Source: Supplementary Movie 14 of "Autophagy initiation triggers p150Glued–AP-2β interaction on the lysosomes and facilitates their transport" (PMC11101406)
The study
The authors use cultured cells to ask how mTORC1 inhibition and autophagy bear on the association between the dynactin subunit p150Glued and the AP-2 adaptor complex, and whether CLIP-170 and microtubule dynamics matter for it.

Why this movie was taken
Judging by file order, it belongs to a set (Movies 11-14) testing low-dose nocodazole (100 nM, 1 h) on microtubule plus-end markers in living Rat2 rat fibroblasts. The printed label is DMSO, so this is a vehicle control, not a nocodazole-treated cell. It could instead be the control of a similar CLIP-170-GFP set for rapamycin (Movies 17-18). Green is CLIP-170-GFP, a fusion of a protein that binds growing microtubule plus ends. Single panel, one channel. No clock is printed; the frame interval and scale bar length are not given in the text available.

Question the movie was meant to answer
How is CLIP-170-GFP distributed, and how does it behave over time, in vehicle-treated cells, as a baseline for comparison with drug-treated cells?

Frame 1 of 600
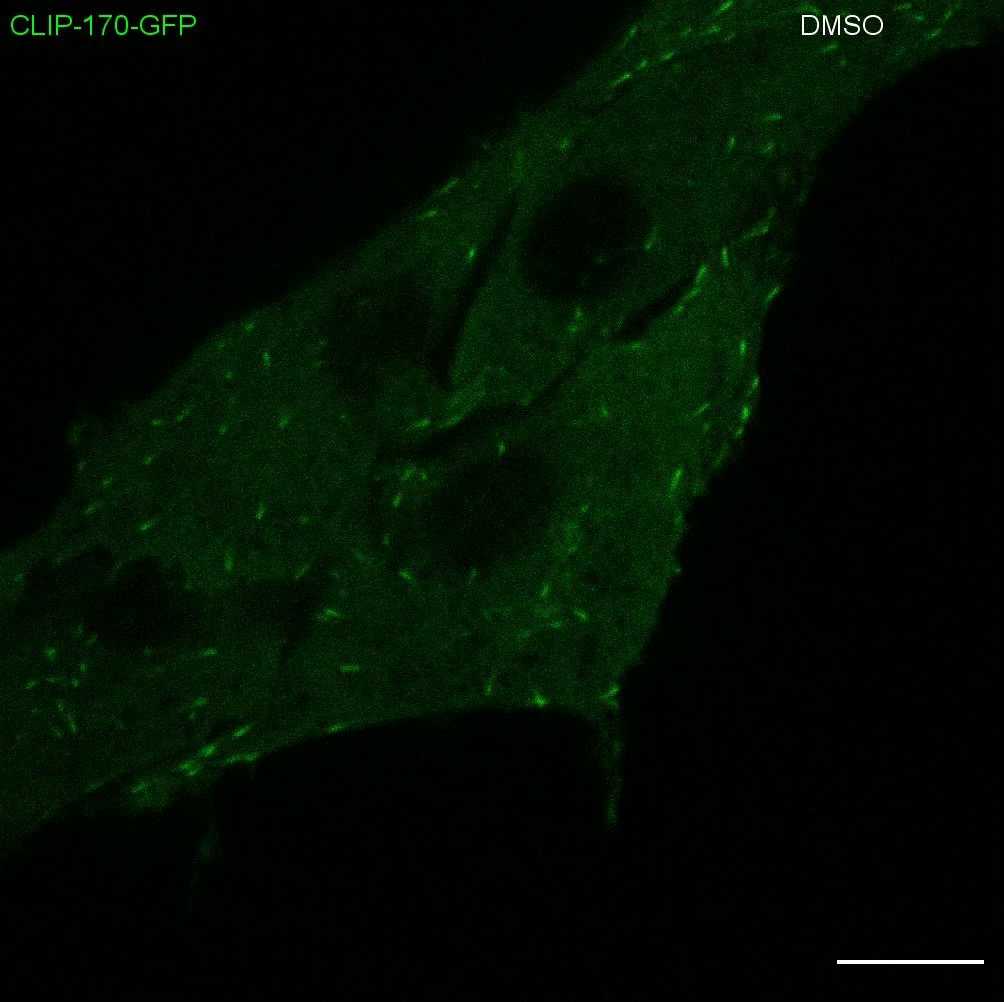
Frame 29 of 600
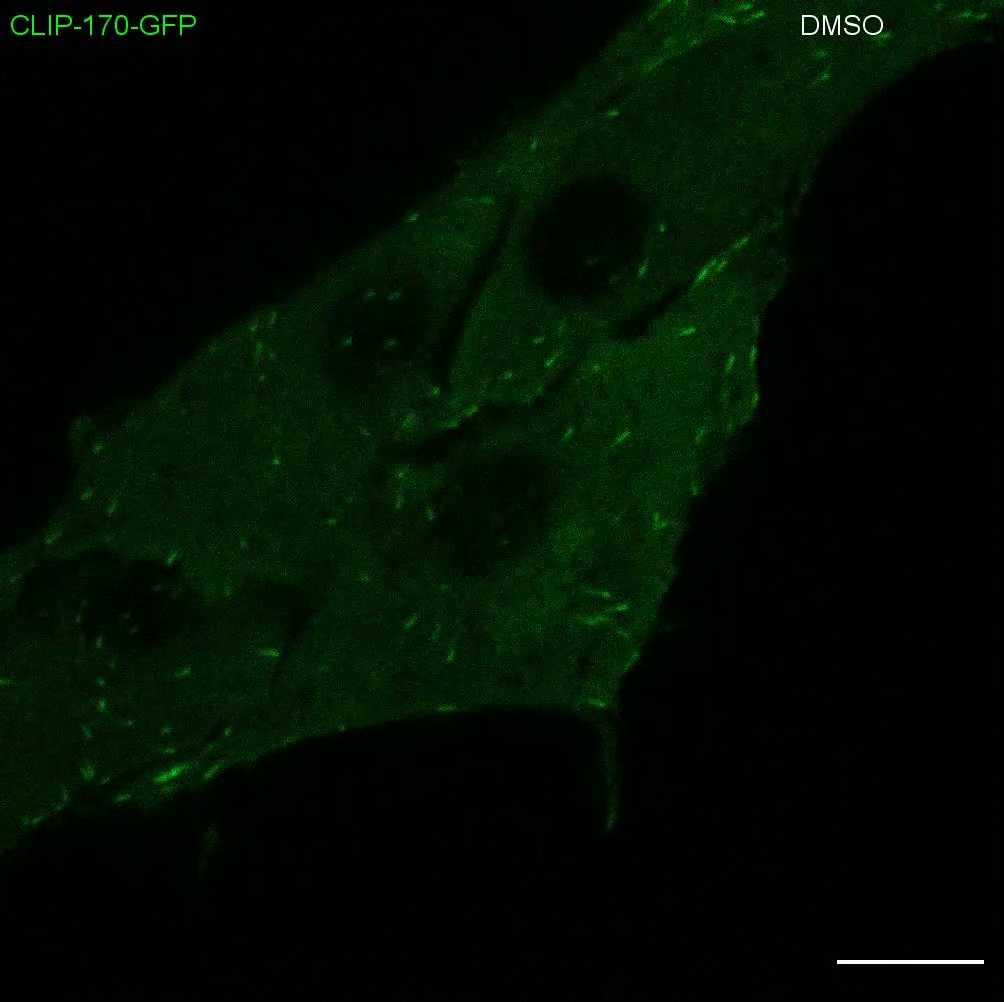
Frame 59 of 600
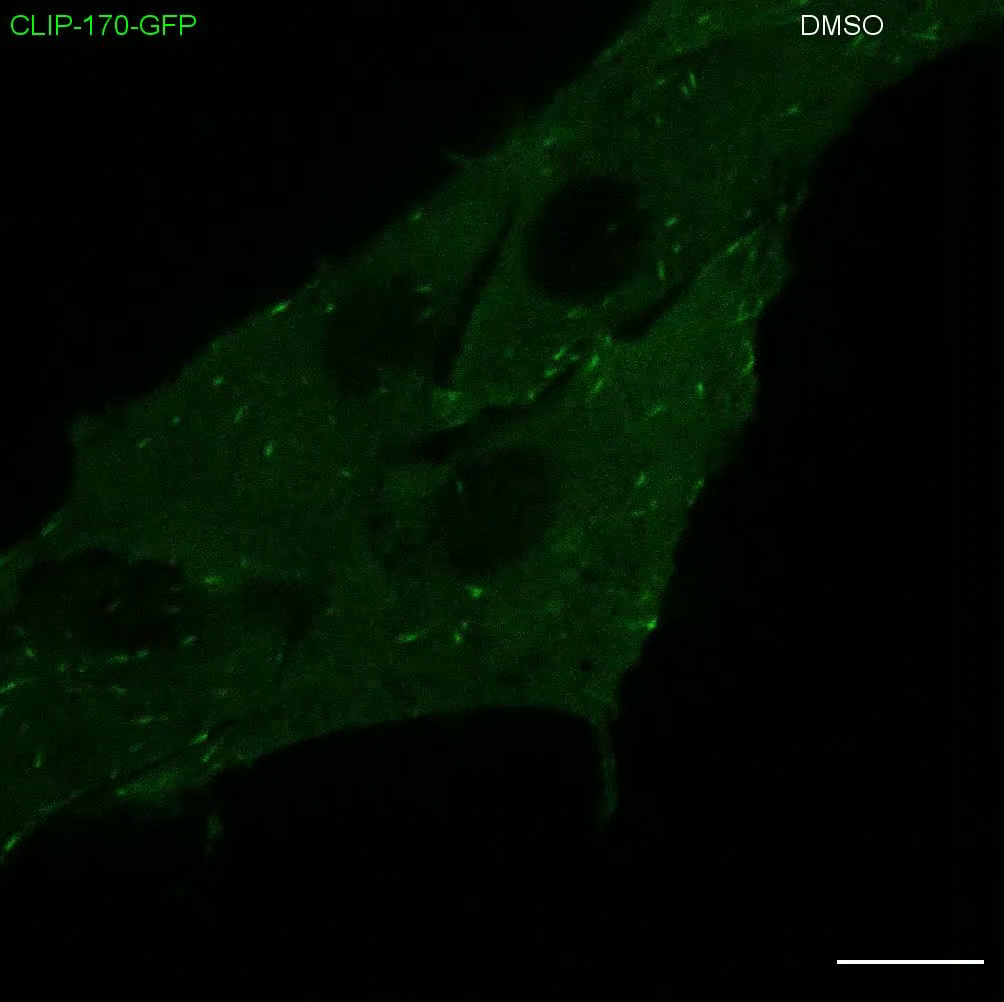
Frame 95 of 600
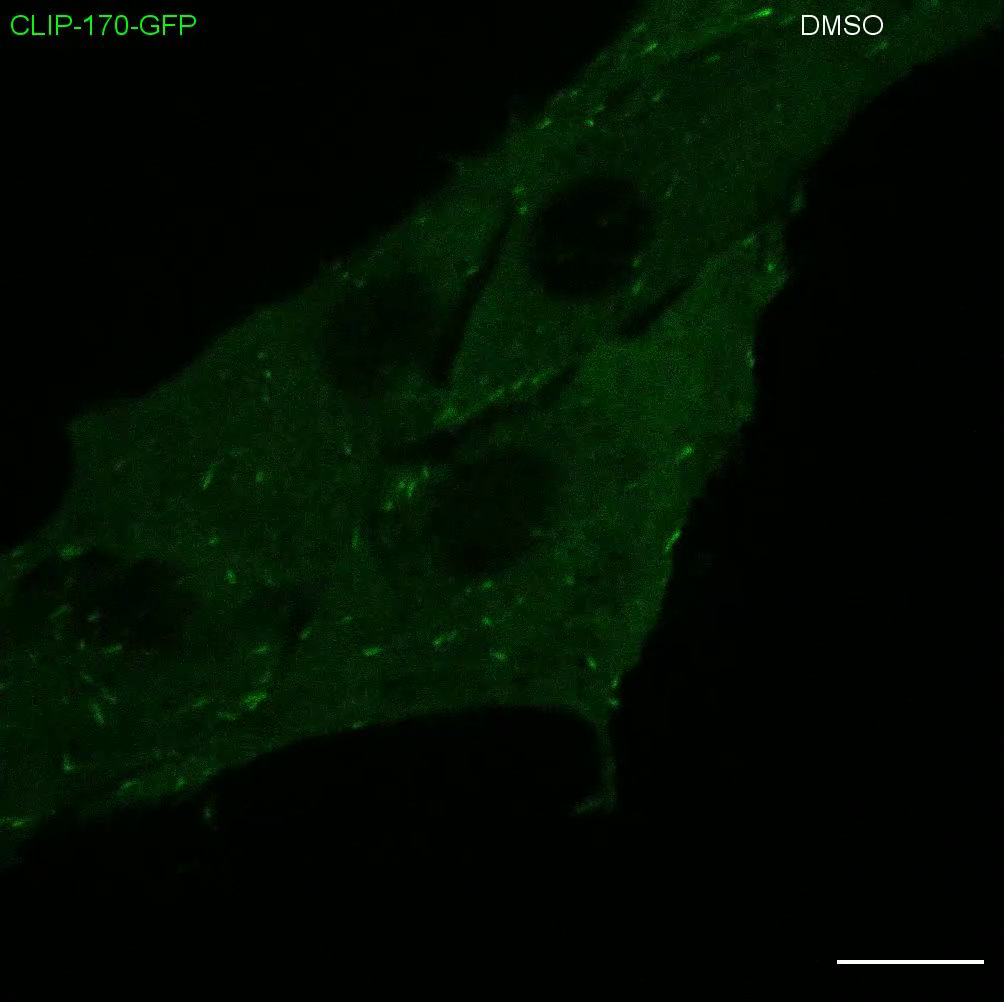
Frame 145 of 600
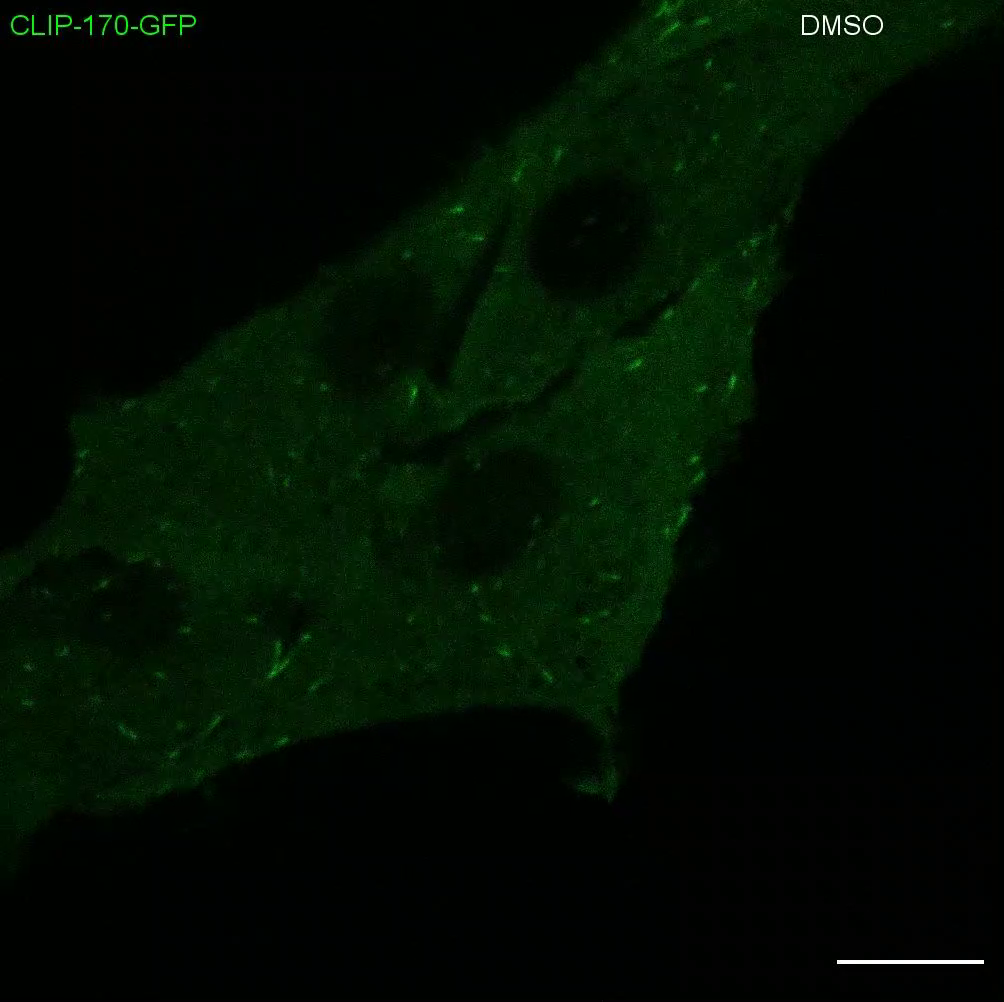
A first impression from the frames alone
CLIP-170 tips become fewer, shorter and slower in vehicle alone, while the soluble pool is largely kept. The frames show dense, elongated CLIP-170-GFP streaks up to about frame 100 and sparse, dim, short spots after about frame 370, while diffuse cytoplasmic signal falls only slightly. My notes record bright tips at about half their frame 59 number, tip advance down by about a quarter per frame, and a pool loss of about a seventh. Bleaching alone should not slow tips, so the growing ends themselves probably change. Possible causes are light damage, cooling, altered EB1 or tubulin supply, or post-translational change of CLIP-170 (in other work phosphorylation lowers its microtubule binding). This matters because low-dose nocodazole is expected to damp the same readout, so the control drifts in the direction of the treatment.

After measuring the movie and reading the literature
Microtubule tips slow during filming of control cells
In two of two films of vehicle-treated fibroblasts marked with CLIP-170, growing microtubule tips become fewer and advance roughly a quarter to a third more slowly within three minutes of filming; light damage is a likely cause, but no film tests it, and slowing was not significant in a rapamycin film or an EB3 film.

The cause of this drift is untested: no film here varies the light, refocuses, or carries a second tip marker. What can be seen is the following.

CLIP-170 marks the growing ends of microtubules. In this vehicle-treated field, tips counted relative to the cytoplasmic pool fall from 86 to 38 per frame, while the pool loses only 13%. Remaining tips advance more slowly, 1.42 falling to 1.03 pixels per frame, ratio 0.73; allowing for thresholds, 15-30%. Dimming early comets artificially raises measured speed and length, so fading does not create the slowing. Comets keep their transverse width, and edge and interior slow together. Falling edge and hole contrast leaves room for a focus or compression contribution to the counts.

Slowing is significant in 2 of 2 CLIP-170 vehicle movies (the second, 0.68), but in only 2 of 4 movies without nocodazole: not with rapamycin (0.88, p 0.11; mean speed barely changed) and not for EB3 (0.94, p 0.69). Loss of tips is wider, 4 of 4 without nocodazole, and also seen in the CLIP-170 nocodazole movie.

The first reader left open whether growth slows or loading weakens. In both vehicle movies comet length falls almost with speed, so decay time changes little (1.31 to 1.18 s; 1.57 to 1.48 s), and fitted amplitude is nearly steady. The simplest inference is slower growth leaving a shorter comet. This applies only to tips still detected. The raw comet peak falls, bright tips are favoured by detection, and tip number falls more than speed, so some loss of loading, about a fifth or more among vanished tips, is not excluded. EB3 amplitude does fall, 2.49 to 1.72, in a movie whose focal plane seems to move.

Light damage is my leading inference, 0.6. Cells are lit 200 ms in every 300 ms, and the nearest paper I opened, PMC4611486, reports 11% slowing of EB1 tips from weak 488 nm readout alone and up to half under stronger light. The rapamycin and EB3 results speak against a uniform effect. Comet length following growth velocity is also known, for EB3 (PMC8606533). What is new is the CLIP-170 example and its time course.

The source paper averages each cell over the film; Fig. S6 shows this field as a first frame and projection, and Fig. S7 the rapamycin set, neither resolved in time. Its nocodazole conclusion is not undermined by what I measured: the nocodazole cell has only 8 directed tracks in the first bin. This is a real imaging caution of a known kind.

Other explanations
Each as main cause; none was tested by experiment.
1. Cooling or disturbance after mounting, 0.15. For: would slow growth. Against: 37 C incubator; films start at their fastest, though how dishes were handled is unknown.
2. Weaker CLIP-170 or EB loading, including phosphorylation, 0.10. For: tips lost exceed speed lost; EB3 amplitude falls; selection bias can hide a loss of about a fifth. Against: fitted amplitude of remaining CLIP-170 tips is nearly steady in both DMSO movies.
3. Focus drift, 0.08, probable contributor to counts. For: edge and hole contrast fall; EB3 movie appears to shift plane. Against: transverse width stable in both DMSO CLIP-170 movies; edge and interior slow alike.
4. Bleaching alone, 0.02. For: pool falls 13%. Against: contrast to pool and speed fall; dimming raises measured speed.
5. Video compression, 0.02. For: frame noise falls 4.69 to 4.07, and dim tips may be smoothed away. Against: bright tips slow as well.

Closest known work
Nearest: PMC4611486 (opened by passages), light-induced cell damage in live-cell super-resolution microscopy. Same: tip speed falls under light; weak 488 nm readout alone slowed EB1-YFP by 11%, stronger 640 nm by 40-50%; calls microtubule dynamics a light sensor. Differs: HeLa, EB1, measured before and after irradiation. Left as new: CLIP-170 in Rat2 cells, a continuous three-minute time course, and comet length falling with speed.
PMC8606533 (opened by passages): EB-3 comet length follows growth velocity, decoration time about 2 s, also under nocodazole; no filming drift; significantly bleached cells discarded.
PMC8718804 (opened; no match for microtubule terms): blue light and PC3 motility.
PMC10620154 (abstract only): light prolongs mitosis.
PMC5354776 (abstract only): EB1 phosphorylation enhances CLIP-170 at astral ends; bears only on the loading rival.

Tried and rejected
A low detection threshold (DoG 5) counted about 380 spots per frame, many of them noise, and blurred the drop; higher and pool-relative thresholds replaced it. Comparing bright and dim cells in Movie 18 for GFP-sensitised damage left 4 late tracks in the dim group: cannot tell. Speeds in nocodazole rejected for 2-8 tracks per bin. Movie 18 edge speeds (1.30, 1.22, 1.28, 1.40, 1.05) show no steady fall, although interior speeds fall 1.25 to 1.07.

